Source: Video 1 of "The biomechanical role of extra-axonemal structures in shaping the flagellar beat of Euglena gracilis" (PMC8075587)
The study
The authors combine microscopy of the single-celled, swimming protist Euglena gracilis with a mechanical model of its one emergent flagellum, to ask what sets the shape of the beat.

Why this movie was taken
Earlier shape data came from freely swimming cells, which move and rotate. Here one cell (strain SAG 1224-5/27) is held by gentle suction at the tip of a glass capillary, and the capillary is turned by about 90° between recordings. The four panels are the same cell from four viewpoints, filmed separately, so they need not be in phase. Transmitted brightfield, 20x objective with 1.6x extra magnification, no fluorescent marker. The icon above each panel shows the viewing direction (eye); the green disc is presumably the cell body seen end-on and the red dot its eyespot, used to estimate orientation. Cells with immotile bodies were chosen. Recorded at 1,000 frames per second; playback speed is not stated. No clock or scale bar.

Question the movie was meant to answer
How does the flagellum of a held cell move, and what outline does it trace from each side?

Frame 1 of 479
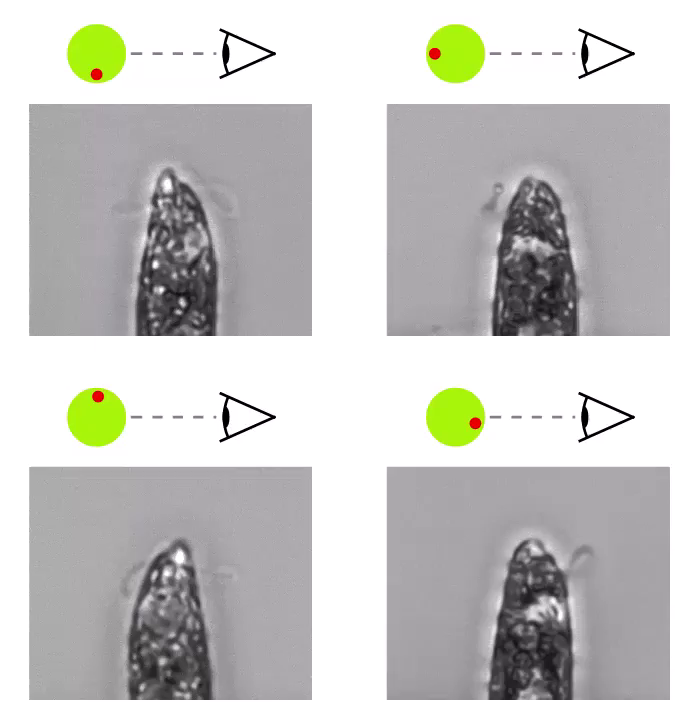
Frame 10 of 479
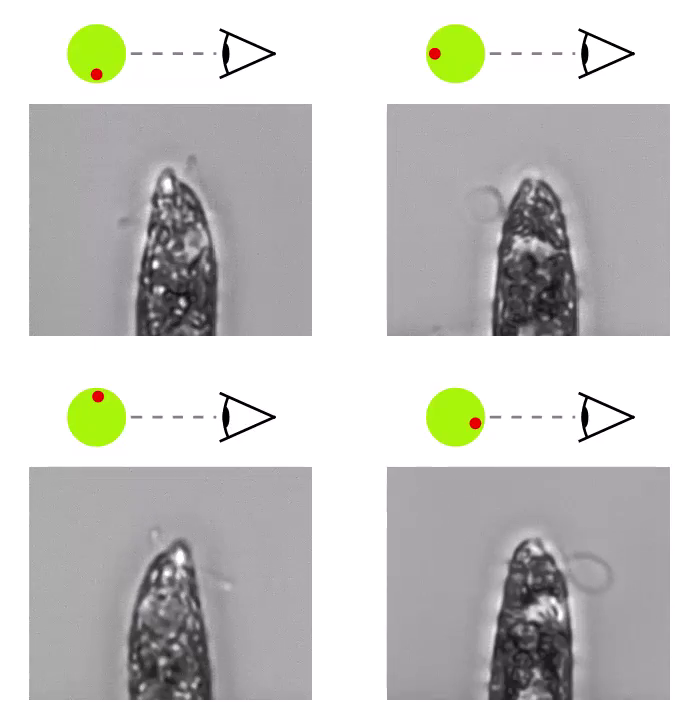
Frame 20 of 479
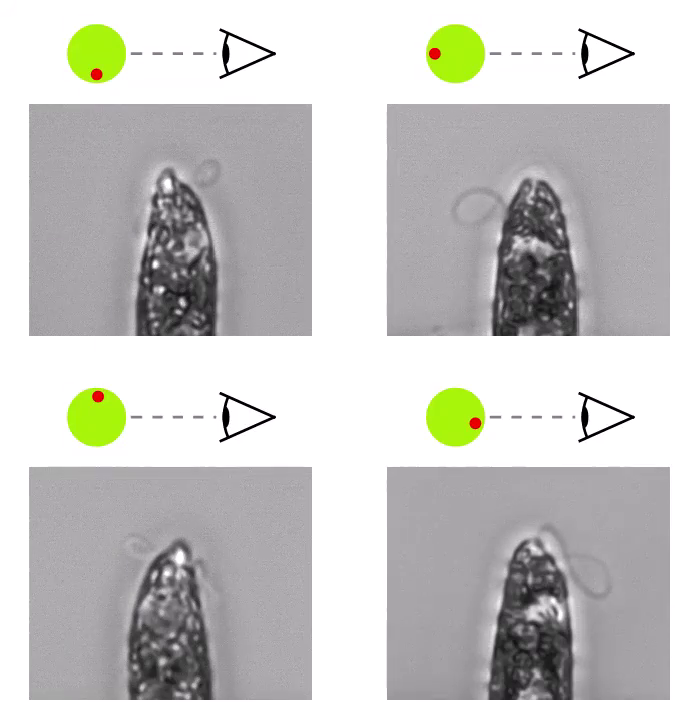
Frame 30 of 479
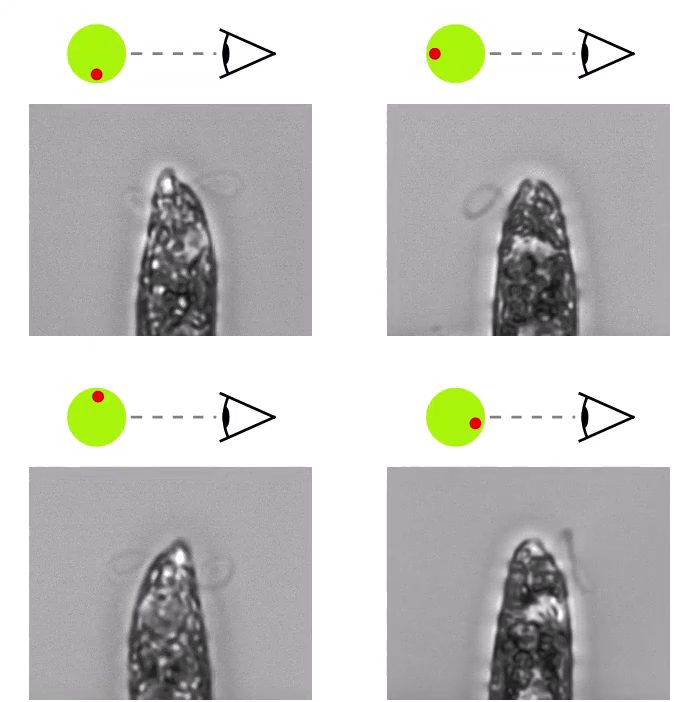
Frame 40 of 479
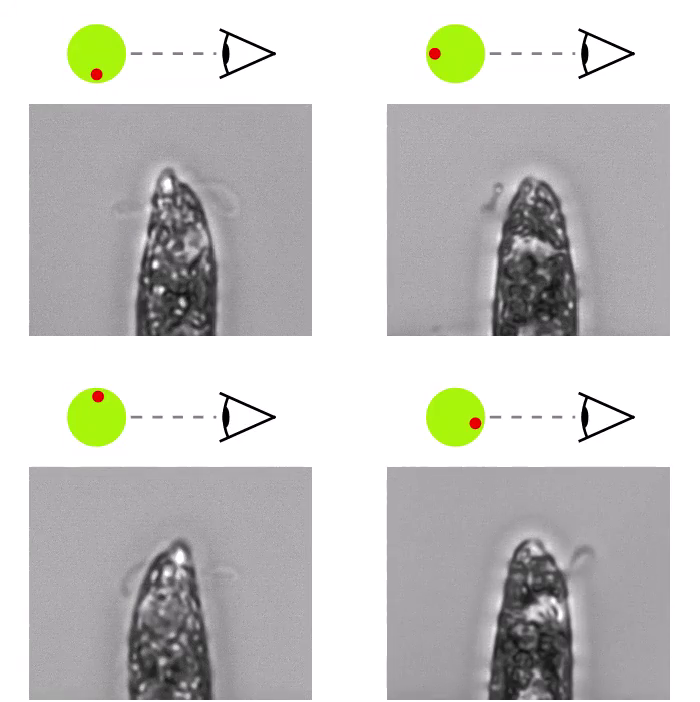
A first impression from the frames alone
The flagellum's widest loop swaps between two roughly perpendicular viewing directions once per beat, with the body held still. Seen: in the right views the flagellum is an open loop around frames 10-20, while the left views show only short pieces or a small hook. Around frames 28-36 the right views narrow to a line, and the left views show loops on both flanks. Inference: at the edge-on moment most of the visible flagellum lies near one flat sheet facing the left viewpoints, then twists out of it. Neither a fixed plane nor a rigid, steadily turning helix easily gives such a deep collapse in one direction with a double loop in the other. The beat may be better described as alternating between two near-flat shapes. The recordings are not synchronised, so the exact phase relation is unproven.

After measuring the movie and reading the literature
Euglena's lasso looks flat from alternating sides
In one held Euglena cell, one recorded beat per viewpoint shows the whip as an open loop from one side while it looks like fragments from a quarter-turn away, and later the reverse; the source paper already draws this, and its lasso model can produce it without the whip switching between two flat shapes.

The decisive test, two synchronised views of one beat, cannot be run on this movie. What follows rests on one cell, four viewpoints and one recorded beat per viewpoint.

Euglena pulls itself along with one flagellum that whirls like a lasso. The first reader saw that the flagellum of a held cell is an open loop from one side when it looks like fragments from a quarter-turn away, and later the reverse. They proposed alternation between two near-flat shapes.

The narrowing is real, measured in three of four views and seen by eye in the fourth. In the top-right view the outline falls from 1670 to 491 square pixels; in the bottom-left the two loops together fall from 1668 to 409. But each image is stored twice, and camera noise repeats every 20 distinct images: one beat per view has been looped twelve times, so the regular kymograph is not replication.

Whether the directions truly exchange is less certain. As displayed, the left views lag the top-right by 6 to 11 of 20 images. The top-left view comes close to a true exchange (r = -0.75); the bottom-left does not (r = -0.23). For a few images both directions show open loops, so the flagellum is not flat then. When the left views show scraps, much of the flagellum is probably hidden by the dark body (inferred). Height above the cell tip supports the alignment of three panels; the fourth is unresolved by a quarter beat.

Are two flat shapes needed? I minimised the paper's axoneme-plus-rod energy with its parameters, without drag. Outlines vary in opposition in 10 of 18 perpendicular view pairs; in the other 8 they do not, and the cell's true azimuth is unknown. In a favourable pair one view thins to an axis ratio of 0.10 while the other stays open. The model has one flatter stage per beat, and its best-fit plane changes by at most 32.5 degrees. So a travelling twist is sufficient; that this cell does the same is inferred. A rigid flat ring also collapses, contrary to the reader's argument, but twice per turn.

The nearest known work is the source paper itself. Figure 3b overlays phase-coloured outlines from all four views, and the exchange can be read from the colours. The text describes a plane turning 90 degrees and back along the curve, and says reliable 3D shapes cannot be recovered from held cells.

What is left is small: flatness plotted against beat phase, which the model predicts and I did not find plotted. The two-flat-shapes reading is not excluded, but it is disfavoured.

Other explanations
1. True alternation between two near-flat, roughly perpendicular whole-flagellum shapes (about 10%). Seen for: narrowing at different stages; TL offset near half a beat (r -0.75 with TR). Against: both directions open at u13-15; BL offset 6, not 10; at the left-view minimum much of the flagellum probably lies in front of or behind the body (inferred from eyespot icons), so fragments need not mean edge-on. Untested in 3D. 
2. Panel alignment creates the apparent exchange (about 10% as main contributor). For: separate recordings, BR conflict, one beat per view. Against: three panels agree within 1 image by axial height; narrowing within a view needs no alignment. 
3. Rigid steadily turning flat ring (<5%). It can collapse alternately in perpendicular views, contrary to the first reader's logic, but twice per turn; TR narrows once per cycle and its visible loop stays on one flank. 
4. Rigid steadily turning helix (<3%): only one 1.5-turn example was tested, hull ratio 1.0; other helices untested. 
5. Fixed planar beat (<1%): at nu=0 the model's edge-on view is always a line, unlike the loops seen in both directions. 
6. Focus or contrast loss alone (<3%): affects faint pieces, but the ring-to-line change is gradual.

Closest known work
Nearest: PMC8075587 (opened, the source). Same cell, same views, outlines by phase, torsion-dipole geometry and model. Left as new: only the openness-by-phase numbers and the model's flatness-by-phase curve. 
PMC8075576 (opened, Insight): same lasso and out-of-plane mechanism, no view analysis. 
PMC8249298 (opened): sperm 3D beat by holography with gyration-tensor planarity; same kind of measurement, different cell. 
PMC13288012 (opened): holographic tracking of the non-planar Reclinomonas flagellum; passages read show no Euglena. 
PMC8277818 (opened): trypanosome paraflagellar rod and non-planar motion; related structure, different beat. 
PMC11588070 (opened): Euglena light-dependent beat switching; passages read do not treat beat-plane geometry. 
PMC6737910 (search result only): multifocal 3D beats of Trypanosoma and Leishmania. 
Rossi et al. 2017 (3D Euglena reconstruction): not returned by my search; known only as cited and adapted in the source.

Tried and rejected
Closed-hole area and skeleton length after temporal-median subtraction: ghosts and halo, replaced by flank hulls. BR hull: halo-contaminated, qualitative only. Beat-to-beat phase variation: meaningless, the beat is looped. BR synchronisation: conflicting. Full-band TL-TR axial match: uninformative (0.12). My first statement that the offset is 'not a clean half-beat' in general was too strong: TL is near half a beat. My first figure for the model plane swing (34 degrees) is corrected to 32.5. 3D recovery from the four panels not attempted: body occlusion, no synchrony, uncertain BR phase.

